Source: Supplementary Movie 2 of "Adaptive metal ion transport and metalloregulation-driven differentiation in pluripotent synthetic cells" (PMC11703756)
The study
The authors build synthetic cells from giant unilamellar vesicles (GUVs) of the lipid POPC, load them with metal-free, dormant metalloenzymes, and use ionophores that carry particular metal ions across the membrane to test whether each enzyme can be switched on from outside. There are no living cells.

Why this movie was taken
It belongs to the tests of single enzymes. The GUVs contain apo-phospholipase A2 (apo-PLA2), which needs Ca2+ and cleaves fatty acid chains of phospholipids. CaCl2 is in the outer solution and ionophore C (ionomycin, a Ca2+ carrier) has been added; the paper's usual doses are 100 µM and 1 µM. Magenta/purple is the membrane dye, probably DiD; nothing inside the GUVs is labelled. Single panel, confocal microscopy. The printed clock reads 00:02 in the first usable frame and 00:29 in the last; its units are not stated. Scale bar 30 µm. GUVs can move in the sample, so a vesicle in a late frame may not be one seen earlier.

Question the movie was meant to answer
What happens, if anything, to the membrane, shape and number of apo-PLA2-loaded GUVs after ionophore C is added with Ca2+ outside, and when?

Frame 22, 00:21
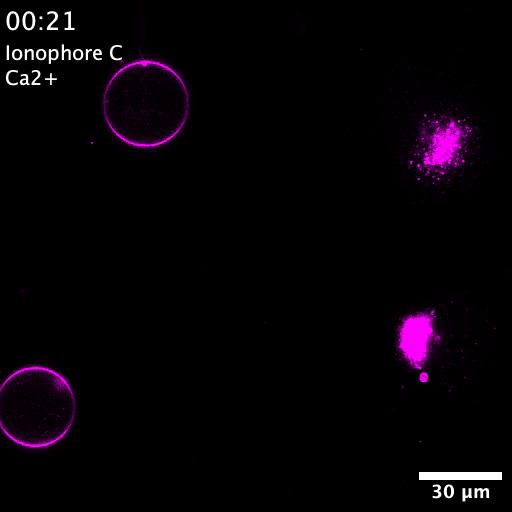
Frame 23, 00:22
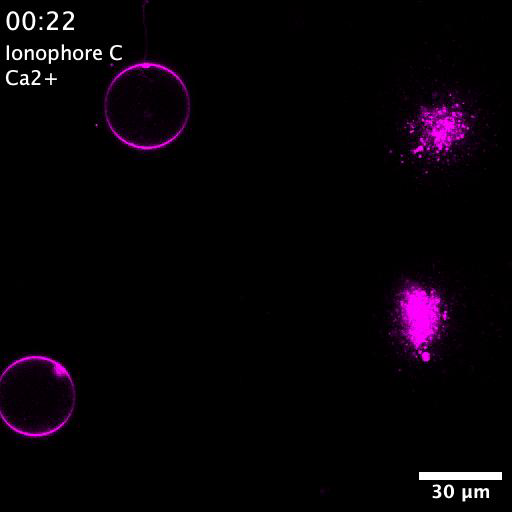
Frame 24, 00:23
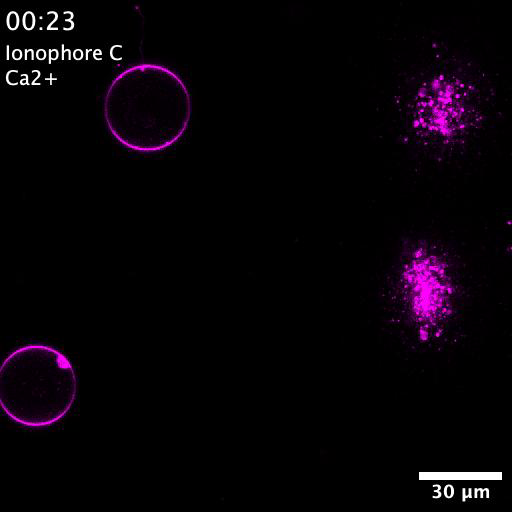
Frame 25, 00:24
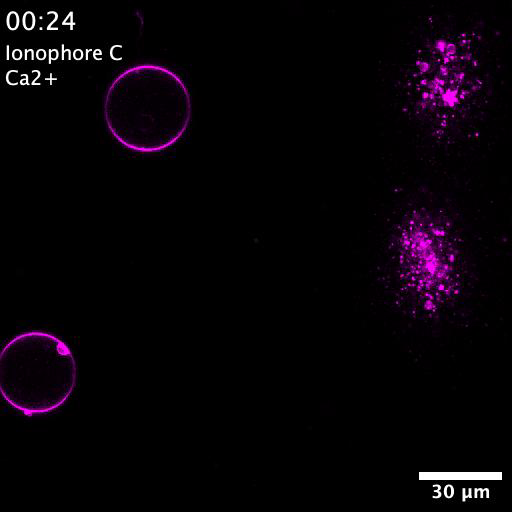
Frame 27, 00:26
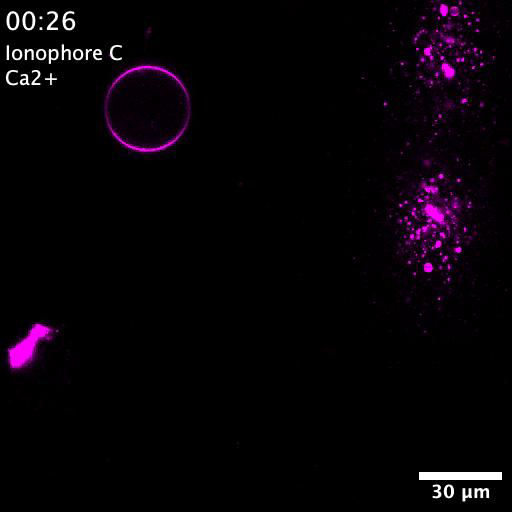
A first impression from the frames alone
Destruction has two opposite steps: compaction, then scattering. Frames: each ring first becomes a dense dyed mass (about 12 by 20 and 8 by 21 µm) within or overlapping its old outline. Only afterwards does the mass open into granules over a wider area. Direct solubilisation should fade the rim, and simple vesiculation should scatter pieces at once. Inference: the ruptured sheet first crumples and sticks to itself, perhaps through Ca2+-oleate bridges or edge tension, then loses cohesion as hydrolysis continues. The order repeats in two vesicles about 140-150 µm apart.

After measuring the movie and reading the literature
Bursting vesicles first clump, then scatter as granules
In both of the two artificial cells seen to burst in this movie, the round membrane kept its size, collapsed within one frame into a dense blob, and then loosened over the next frames into spreading granules; why it does so was not tested.

The tests that would settle the cause cannot be run on these files: there is no enzyme-free burst, no z-stack, no fast imaging and no EGTA trial. What follows separates what is seen from what is guessed.

Seen: two vesicles burst in view and both follow the same order. The right one keeps a radius of 17.1-17.3 µm to frame 21, is a 20 x 12 µm mass in frame 22, and then opens, its half-dye radius going from 5.9 to 11.9 µm and its pieces from 5 to 58. The left one keeps 13.9-14.0 µm to frame 26, is a smooth 20 x 9 µm body in frame 27, then breaks into 17 and 31 pieces. A third debris field shows the opening only; a fourth vesicle never bursts. The collapse holds at every threshold tried.

Several results count against a strong reading. The masses are saturated in both colour channels, so granules may already be packed inside. Dye in the slice rises only 1.1-1.5-fold at collapse, against 2.8-3.3-fold predicted for loss-free compaction, which clipping may or may not explain. At the highest threshold the left mass first narrows before it opens. And Movie 3, the only other PLA2 lysis, shows deformation, budding and shrinkage over 19 minutes instead.

Inferred: the membrane weakened by hydrolysis opens a pore that runs away, and the sheet retracts into crowded, curved membrane. Spreading the original area through the mass gives about 1% lipid by volume, more a loose network than a glued crumple. The spreading equals 0.016-0.072 µm2/s if the clock is in minutes, below free diffusion of micrometre spheres. No push is needed, though pieces that still partly stick would also spread slowly. So calcium-oleate bridging is weakened, not excluded. I give the runaway pore 0.45.

The paper says membranes break and end as 'small micelles' and draws a rim fragmenting in place. Fig. S9e shows a dense clump with granules, undescribed. Fig. S10 is too coarse in time, and Fig. S11 shows stability without ionophore. The nearest known result is collapse of porated anionic GUVs into tubes and buds, which calcium suppresses; melittin can condense liposomes that later disassemble. What remains new is this order in two PLA2-loaded vesicles of one sample: a new example of a known kind, with its mechanism only partly supported.

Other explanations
(1) Ca2+-oleate bridging glues the sheet and further hydrolysis unglues it (first reader). For: Ca2+ and oleate both expected; spread is slower than free diffusion, as partial sticking would give. Against: only about 1% lipid by volume; opening starts by the next frame. EGTA test not available. 0.18. 
(2) Direct fragmentation into a tightly packed cloud of small vesicles. For: interior saturated in both channels; V1 already granular at its edge in frame 20. Against: V3 in frame 27 is one smooth body; both clouds occupy far less than the old outline, so inward movement is still needed. 0.22. 
(3) One slice of a still-extended sheet. For: no z-stack, and in-slice dye rises less than compaction predicts. Against: whole ring gone, mass saturated while a grazing view of a small vesicle averages 95-105 and the V2 rim peak is about 149; never reverts. 0.06. 
(4) Osmotic, light or handling rupture without enzyme. Against: GUVs with all three apo-enzymes and ions but no ionophore reported stable for 60 min, apo-PLA2 GUVs for 20 min with Ca2+. These controls do not burst, so they cannot show what an enzyme-free burst looks like. 0.06. 
(5) Melittin contamination of bee-venom PLA2 (source). For: melittin condenses giant liposomes, which can disassemble. Against: stable without ionophore; PC liposomes needed 150-300 µM and dissolved instead. 0.03.

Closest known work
Nearest: PMC8188222 (Lira 2021), passages opened: pulsed or detergent-porated POPC:POPG GUVs collapse through one expanding pore into tubes and buds within a few hundred ms; neutral POPC reseals or dissolves slowly; Ca2+ protects. Same: abrupt collapse to condensed membrane. Left as new here: PLA2 acting from inside a POPC vesicle, with Ca2+ outside, and later opening into granules (2 vesicles). 
PMC3705284 (melittin, 2013), passages opened: shrinkage to 'condensed liposomes', sometimes then disassembly. Same: compaction, then disassembly. Different: peptide, mostly PG-rich membranes, disassembly linked to more peptide. 
PMC10919074 (2024), passages opened: charge asymmetry lowers edge tension, bursting; no enzyme. 
PMC10342369 (sPLA2 on PC vesicles), abstract opening only: no burst morphology there. 
PMC11703756 (source), passages opened.

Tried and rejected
Gradual shrinkage before burst: rejected, radii constant to about 1%. Threshold artefact: collapse survives all thresholds, V3 opening only partly. Active scattering: not needed. Using the blue channel to escape saturation: failed, equally clipped. Net dye loss at collapse: not seen, but conservation not shown, rise is smaller than predicted. Repeated frames: 20/21 and 25/26 alike but not identical. Movie 3 cluster as a second example: no clear trend.

